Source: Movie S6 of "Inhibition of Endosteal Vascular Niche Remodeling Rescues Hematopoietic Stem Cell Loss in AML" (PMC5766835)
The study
The authors transplant MLL-AF9-driven AML cells into mice and use intravital microscopy to follow blood vessels, stroma and healthy blood-forming cells in living bone marrow and spleen as the leukemia grows.

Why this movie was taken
It is part of the paired imaging of marrow and spleen in leukemic and control mice, looking at healthy blood cells in relation to vessel walls. It shows bone marrow of an anaesthetised leukemic Flk1-GFP mouse; marrow imaging in this study is done in the calvarium (skull). Green: Flk1-GFP endothelial cells. Red: mTomato healthy, non-leukemic haematopoietic cells. Blue: Cy5-dextran (500 kD) in the blood. No colour is assigned to AML cells. After a title card, two areas are shown, apparently one after the other, as maximum projections. The legend says every 30 s for 15 min, 7 frames per second; the printed clock reaches 1380 s, so the duration is uncertain. Scale not given.

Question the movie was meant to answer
How do healthy haematopoietic cells behave at and around the vessel walls in leukemic marrow?

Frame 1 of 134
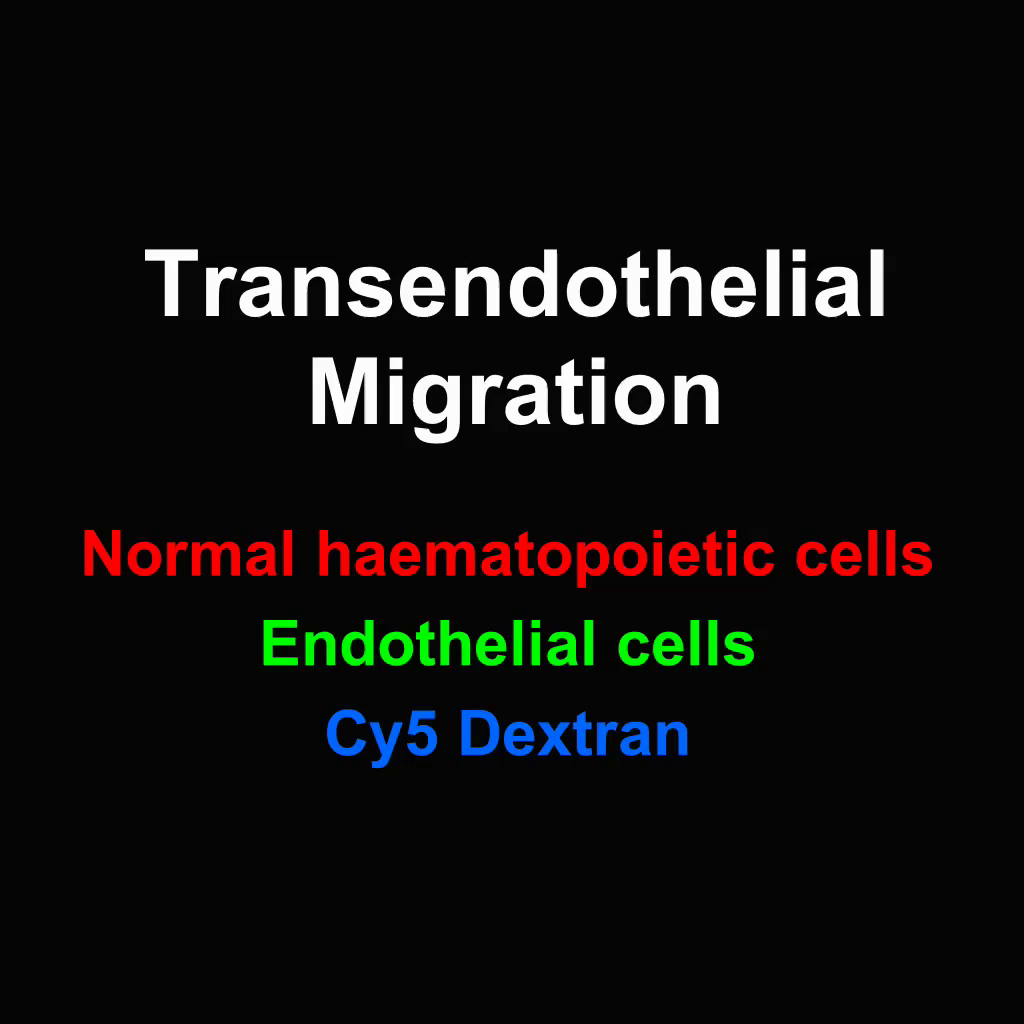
The system is the wall between blood and marrow in the skull of a living leukemic mouse. Marrow sinusoids are thin-walled vessels lined by a single layer of endothelial cells, reported here by Flk1-GFP (Flk1 is VEGF receptor 2). From other work, blood cells cross this layer in both directions: mature leukocytes and some stem and progenitor cells leave for the circulation, while others home back, guided by CXCL12 and held by selectins and integrins such as VLA-4 on VCAM-1. A crossing cell usually slows, adheres, and squeezes its nucleus through a narrow gap within minutes, so imaging every 30 s should catch it.

The mTomato label marks healthy haematopoietic cells without separating stem cells from neutrophils or lymphocytes. Cy5-dextran of 500 kD fills the plasma and should stay largely inside intact vessels, so it outlines the lumen and may reveal leakage. AML cells are unlabelled, so they may occupy space that looks empty. Expanding AML could alter the endothelium and crowd healthy cells toward exit; whether it does is the question.

No tissue is visible yet: this frame is a card naming "transendothelial migration" and the three labels. It states the authors' interpretation, and the direction and frequency of any crossing remain to be seen.

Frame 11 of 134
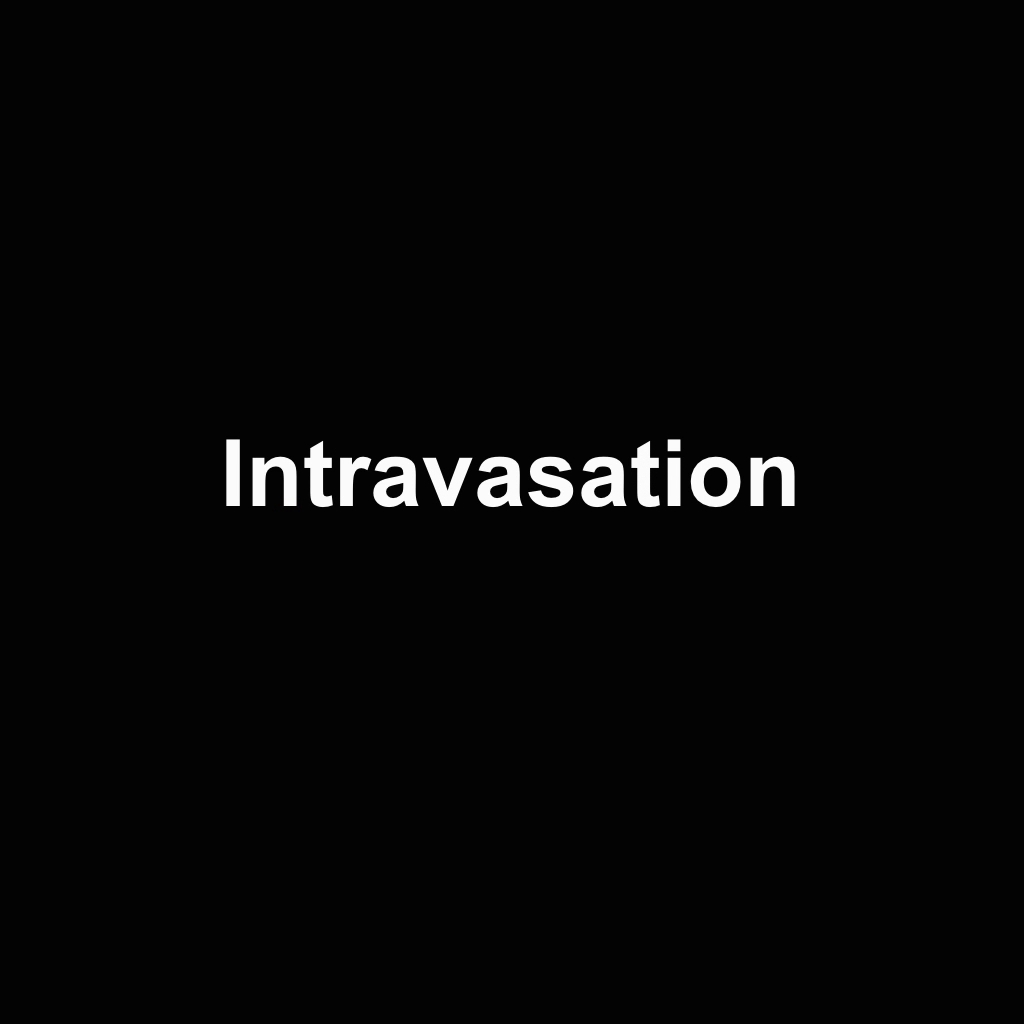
The healthy haematopoietic cells in the coming sequence are said to move from marrow into blood: the card now reads "Intravasation", naming the direction the first card left open. No tissue is visible yet, so this is still the authors' interpretation.

A cell leaving the marrow would have to start outside the Flk1-GFP wall, narrow as it passes through, and end up in the dextran-filled lumen, where flow could carry it off between 30 s frames. A sudden disappearance would therefore fit entry into the blood but not prove it. A cell crawling along the outer wall could also look intravascular, because a maximum projection collapses depth. If exit is confirmed, it would fit healthy cells being lost from leukemic marrow, but normal marrow also releases cells, so a link to AML needs the control mice.

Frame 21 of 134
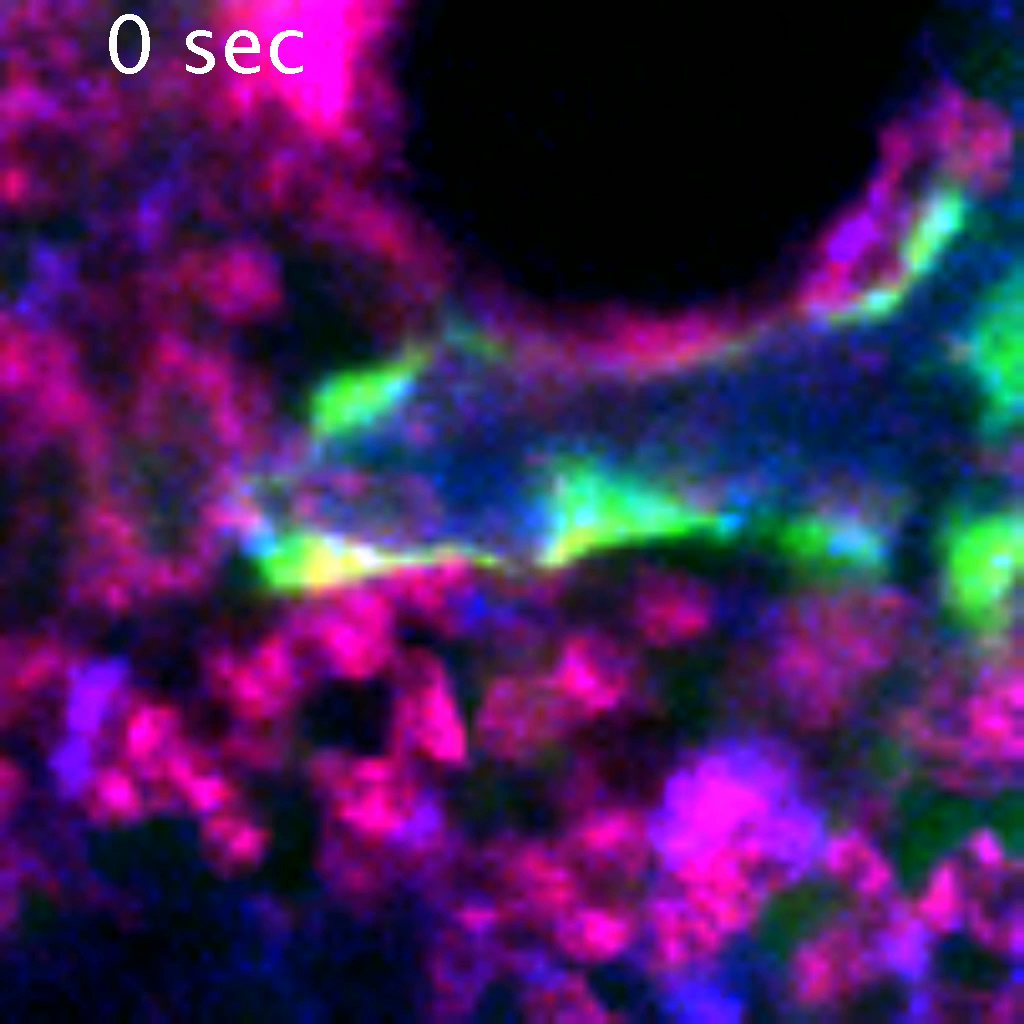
The marrow's blood-tissue boundary is now visible: a sinusoid-like vessel carries dextran plasma between two walls of Flk1-GFP endothelium, with mTomato healthy cells packed against its marrow side. The endothelial lining is uneven, with thick GFP patches, probably cell bodies around nuclei, joined by very thin stretches. Such thin stretches are plausible crossing sites, but a dim stretch is not proof of a gap.

Healthy cells touch the lower wall, and mTomato overlaps GFP at its left end, which fits adhesion, early crossing or simply overlap in depth. A faint rounded mTomato profile also lies within the lumen beside that wall; it could already be intravascular. No movement can be judged at 0 s, so intravasation is not yet shown.

Many marrow cells also carry signal in the dextran channel, brightest in one large cell or cluster. Macrophage uptake is possible, but spectral bleed-through or autofluorescence could explain it, so this is not evidence of leakage. The smooth, unlabelled void pressing on the vessel may be an adipocyte or bone; unlabelled AML cells could occupy smaller gaps.

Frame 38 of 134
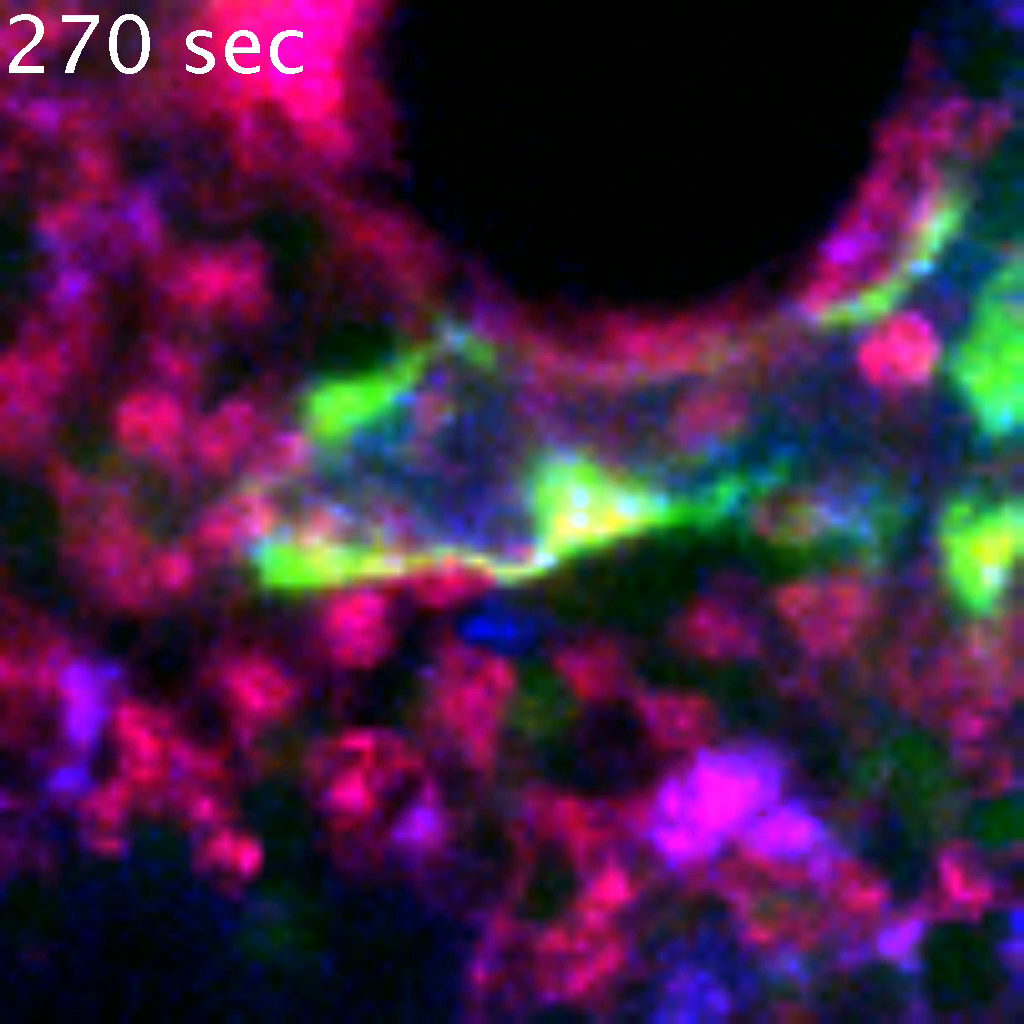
A healthy haematopoietic cell, or part of one, passes from marrow into the sinusoid, giving the first direct support for intravasation. At 120 s a faint mTomato streak leads up to the thin lower endothelium beside the thick Flk1-GFP patch. At 150 s a compact mTomato body sits in the wall with a short tail still outside, and by 180 s it is on the dextran side. At 210 s it is still held against the patch, slightly flattened, and by 240 s only a faint trace is left, so flow probably took it.

The final passage takes about 30 s, and the visible transit from first streak to lumen about 60 s, probably driven by actomyosin if this is a whole migrating leukocyte. The body stays only about 0.6 times as wide as the bright round cells in the lumen, even once it is free of the wall, so squeezing alone does not explain its size. It could be a small leukocyte, or a piece pushed in by a marrow megakaryocyte, which in other work enters sinusoids mostly as protrusions wider than 3 µm (PMC6211653). A bright round mTomato cell farther along the lumen at 270 s cannot be identified as the same cell.

The Flk1-GFP signal at the site falls by nearly half as the body passes and is back by 210 s, which fits a brief gap that closes quickly. No dextran plume appears; the dextran-channel spot beneath the wall was there before the crossing.

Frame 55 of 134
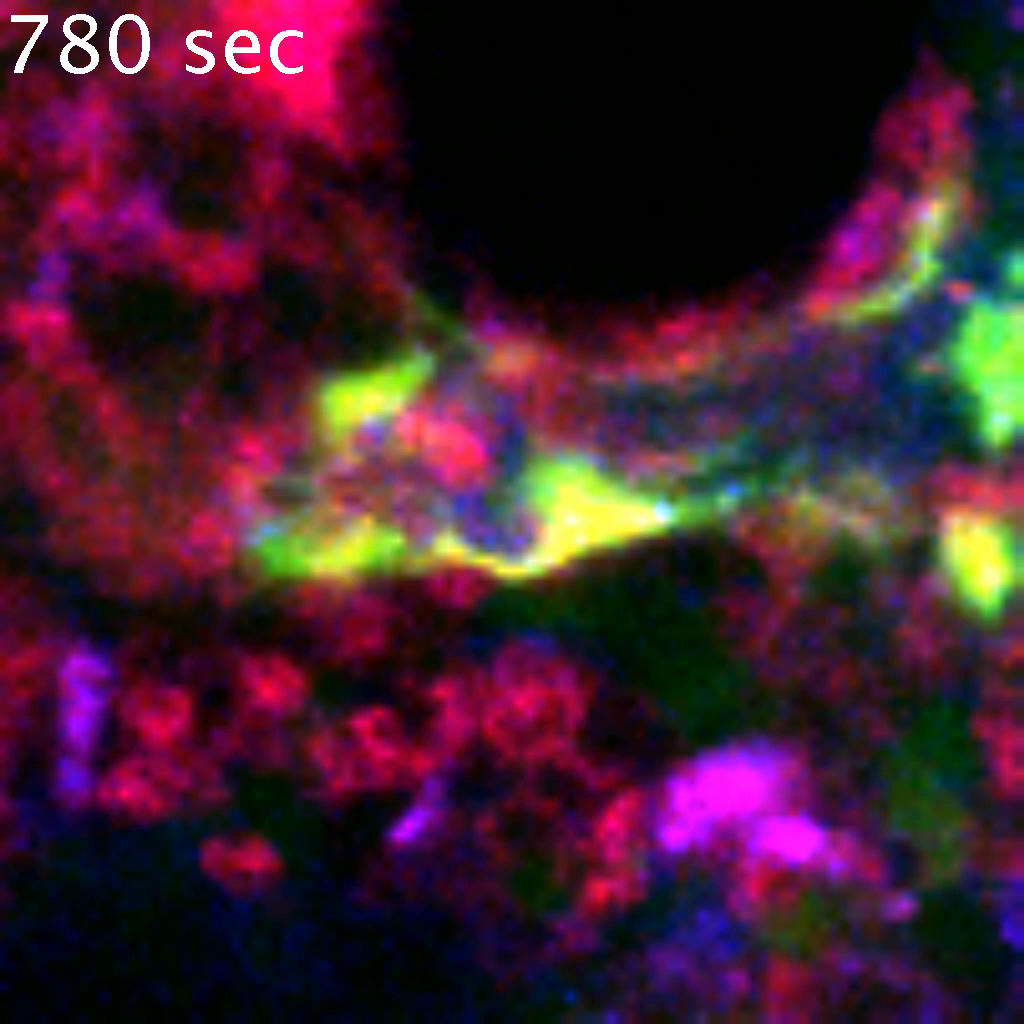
Healthy haematopoietic cells now come and go within the sinusoid lumen, and the recess beside the thick Flk1-GFP patch holds some of them briefly. From 480 s an mTomato body lies on the inner face of the thin lower endothelium. It enlarges by 540 s, reaches the patch by 570 s and is a rounded cell at 600 s. It could be a cell emerging from the wall and rounding up, but it is on the luminal side at every time point, so a blood cell that settles and then slides or crawls along the wall fits at least as well. No squeezed intermediate is seen, and an mTomato cell just outside the wall stays put.

The recess is empty at 630 s, so the cell left within 30 s, probably into the flow. The small mTomato body against the patch at 690 s is therefore a new arrival, not a remnant; it is gone by 720 s, and another cell occupies the recess only at 750 s. The larger mTomato profile near the opposite wall at 780 s cannot be linked to it. A bright round cell at the vessel's far end is present at 600, 630 and 660 s and gone at 690 s, again a brief arrest.

Repeated short stops suggest slower flow or a weakly adhesive surface in the recess. The GFP-lined wall stays continuous and dextran remains in the lumen, so cell traffic occurs without obvious gross leakage.

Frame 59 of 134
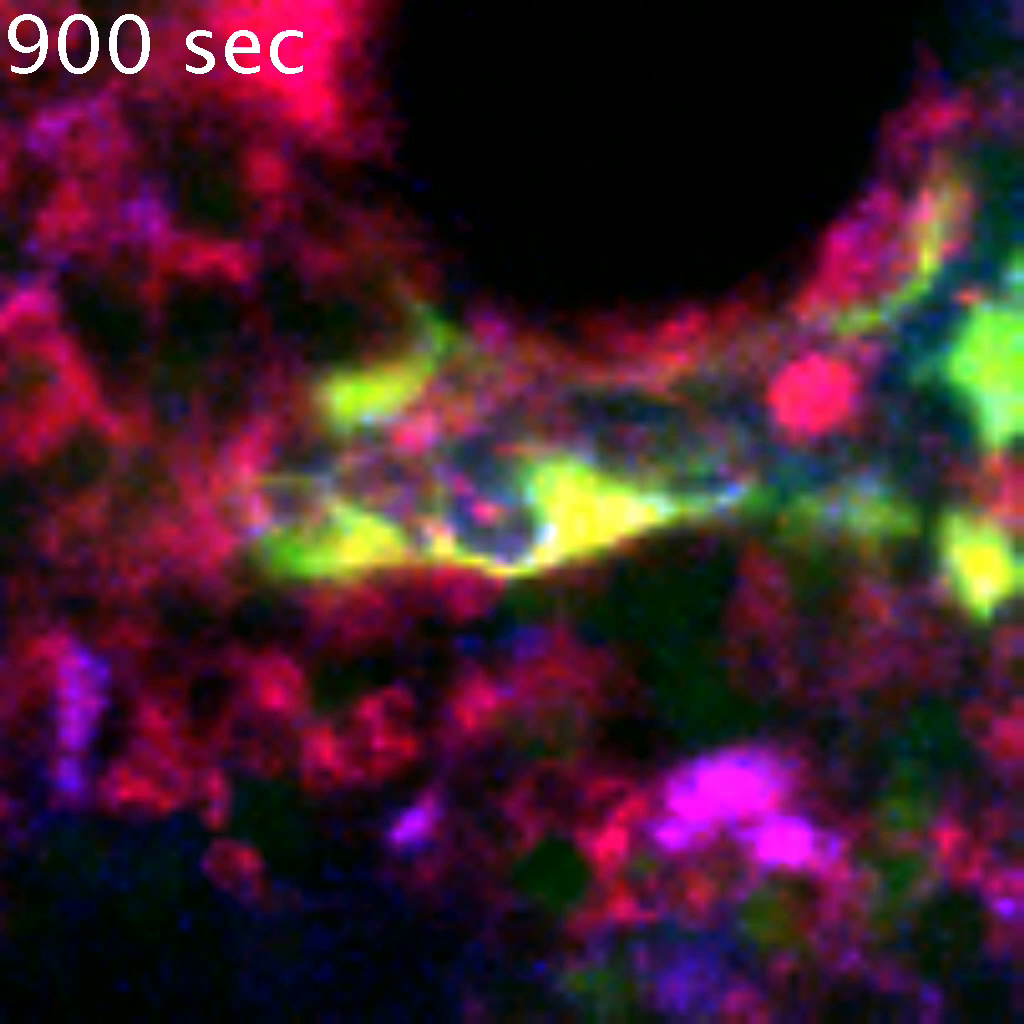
Healthy haematopoietic cells keep passing through the sinusoid lumen, but this interval adds no crossing. The mTomato cell near the opposite wall at 780 s has left that spot by 810 s. A dimmer rounded cell appears farther along the vessel at 840 s, is gone at 870 s, and a bright round one sits still farther along at 900 s. These could be one cell moving intermittently or separate cells carried by flow; 30 s sampling cannot tell. Either way, their stays are short, which fits weak or transient adhesion.

A small mTomato body appears at 870 s in the recess beside the thick Flk1-GFP patch, and a similar one is there at 900 s. Dextran surrounds it on the wall side as well, so it looks free in the plasma rather than like the tip of an emerging cell. A small cell, a fragment or a platelet lodged in slower plasma would all fit. The mTomato cell just outside the wall stays in place, and the endothelial line remains continuous.

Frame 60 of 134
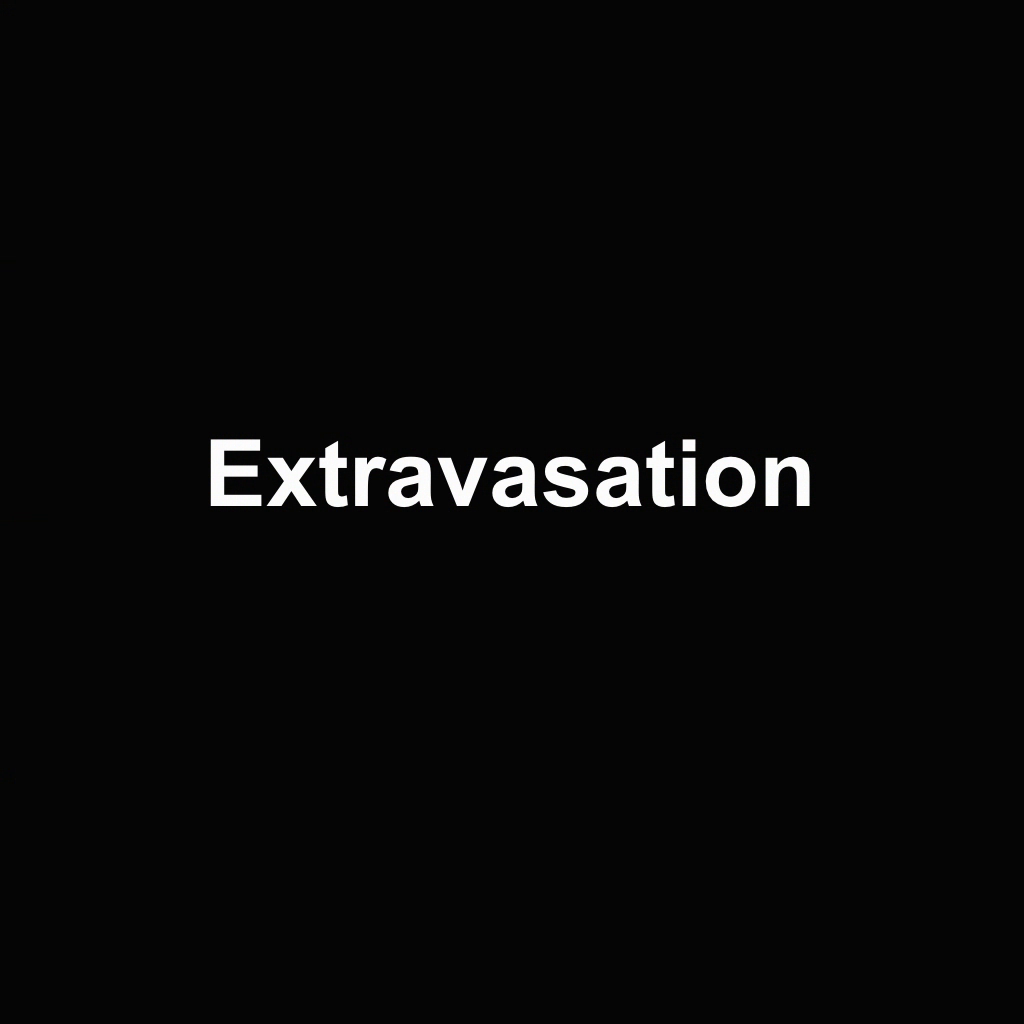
Healthy haematopoietic cells in leukemic marrow are now said to travel the other way as well, from blood into tissue: the card reads "Extravasation". No tissue is visible here, so inward crossing is still the authors' interpretation.

From other work, an entering cell must first resist flow, using selectins and then VLA-4 on VCAM-1, before squeezing between or through endothelial cells toward CXCL12 in the marrow. Convincing evidence would be an mTomato cell that arrests in the dextran-filled lumen, narrows at the GFP wall and ends up outside it. Unlike a cell leaving into flow, it should remain traceable afterwards.

If both directions occur, any loss of healthy cells would depend on the balance of exit and entry, which selected examples cannot measure.

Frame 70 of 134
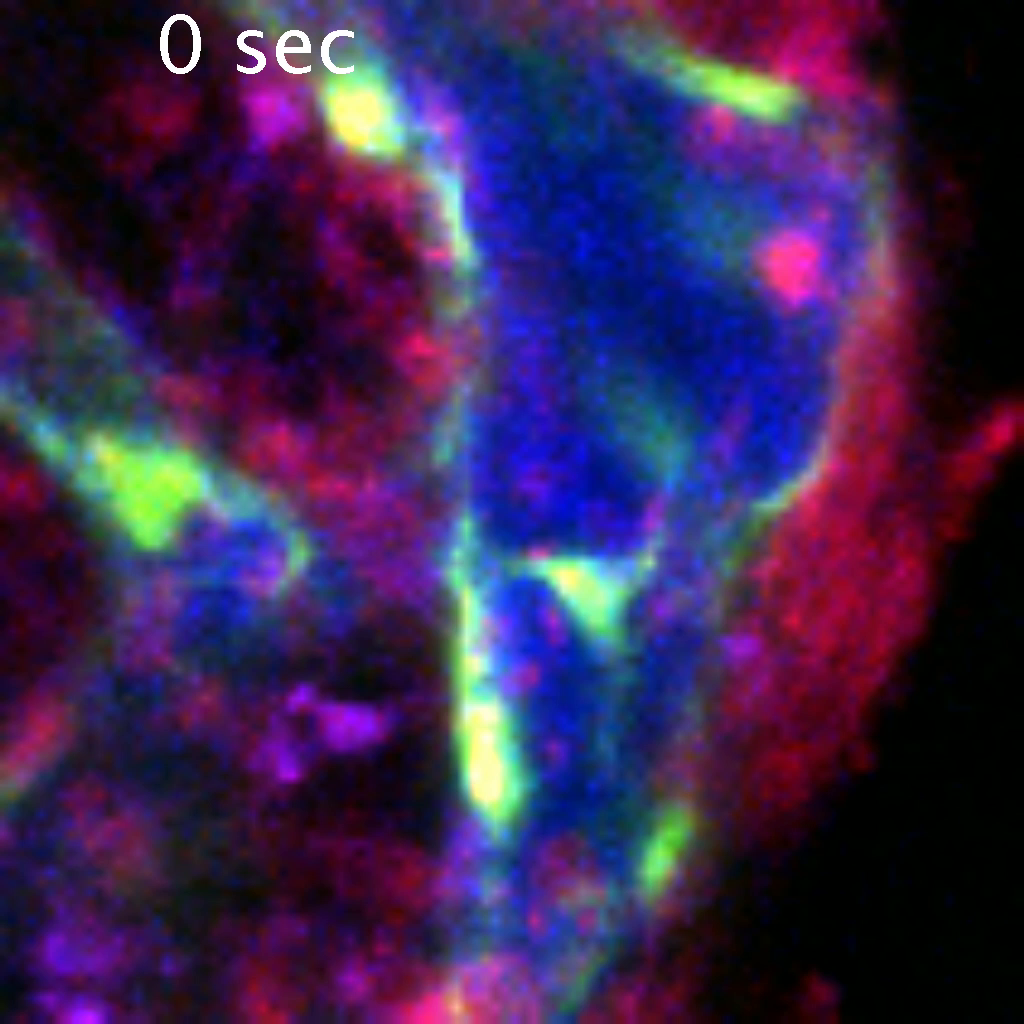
The healthy cells now have a second setting for exchange with blood: a wide sinusoid filled with dextran plasma that narrows where a wedge of Flk1-GFP endothelium appears to split it into branches. An arm of the wedge already reaches toward the inner wall, so the mouth of the inner branch is bridged by endothelium. In other vessels, wide segments and branch points slow or disturb flow, giving blood cells more time to adhere, so this is a plausible place for entry.

One bright, round mTomato cell lies within the lumen near the outer wall, beyond which is a dense mTomato-positive band of marrow. It is one candidate to extravasate, but one time point cannot separate an arrested cell from a passing one, or exclude overlap in depth. Smaller mTomato spots in the narrower branch could be cells, fragments or platelets.

An irregular, branched cell in the marrow carries both mTomato and dextran-channel signal, fitting a macrophage that has taken up dextran, although bleed-through or autofluorescence remains possible. Diffuse dextran signal around the blunt end of the neighbouring vessel may be lumen leaving the imaged depth, or leakage. No crossing is shown yet.

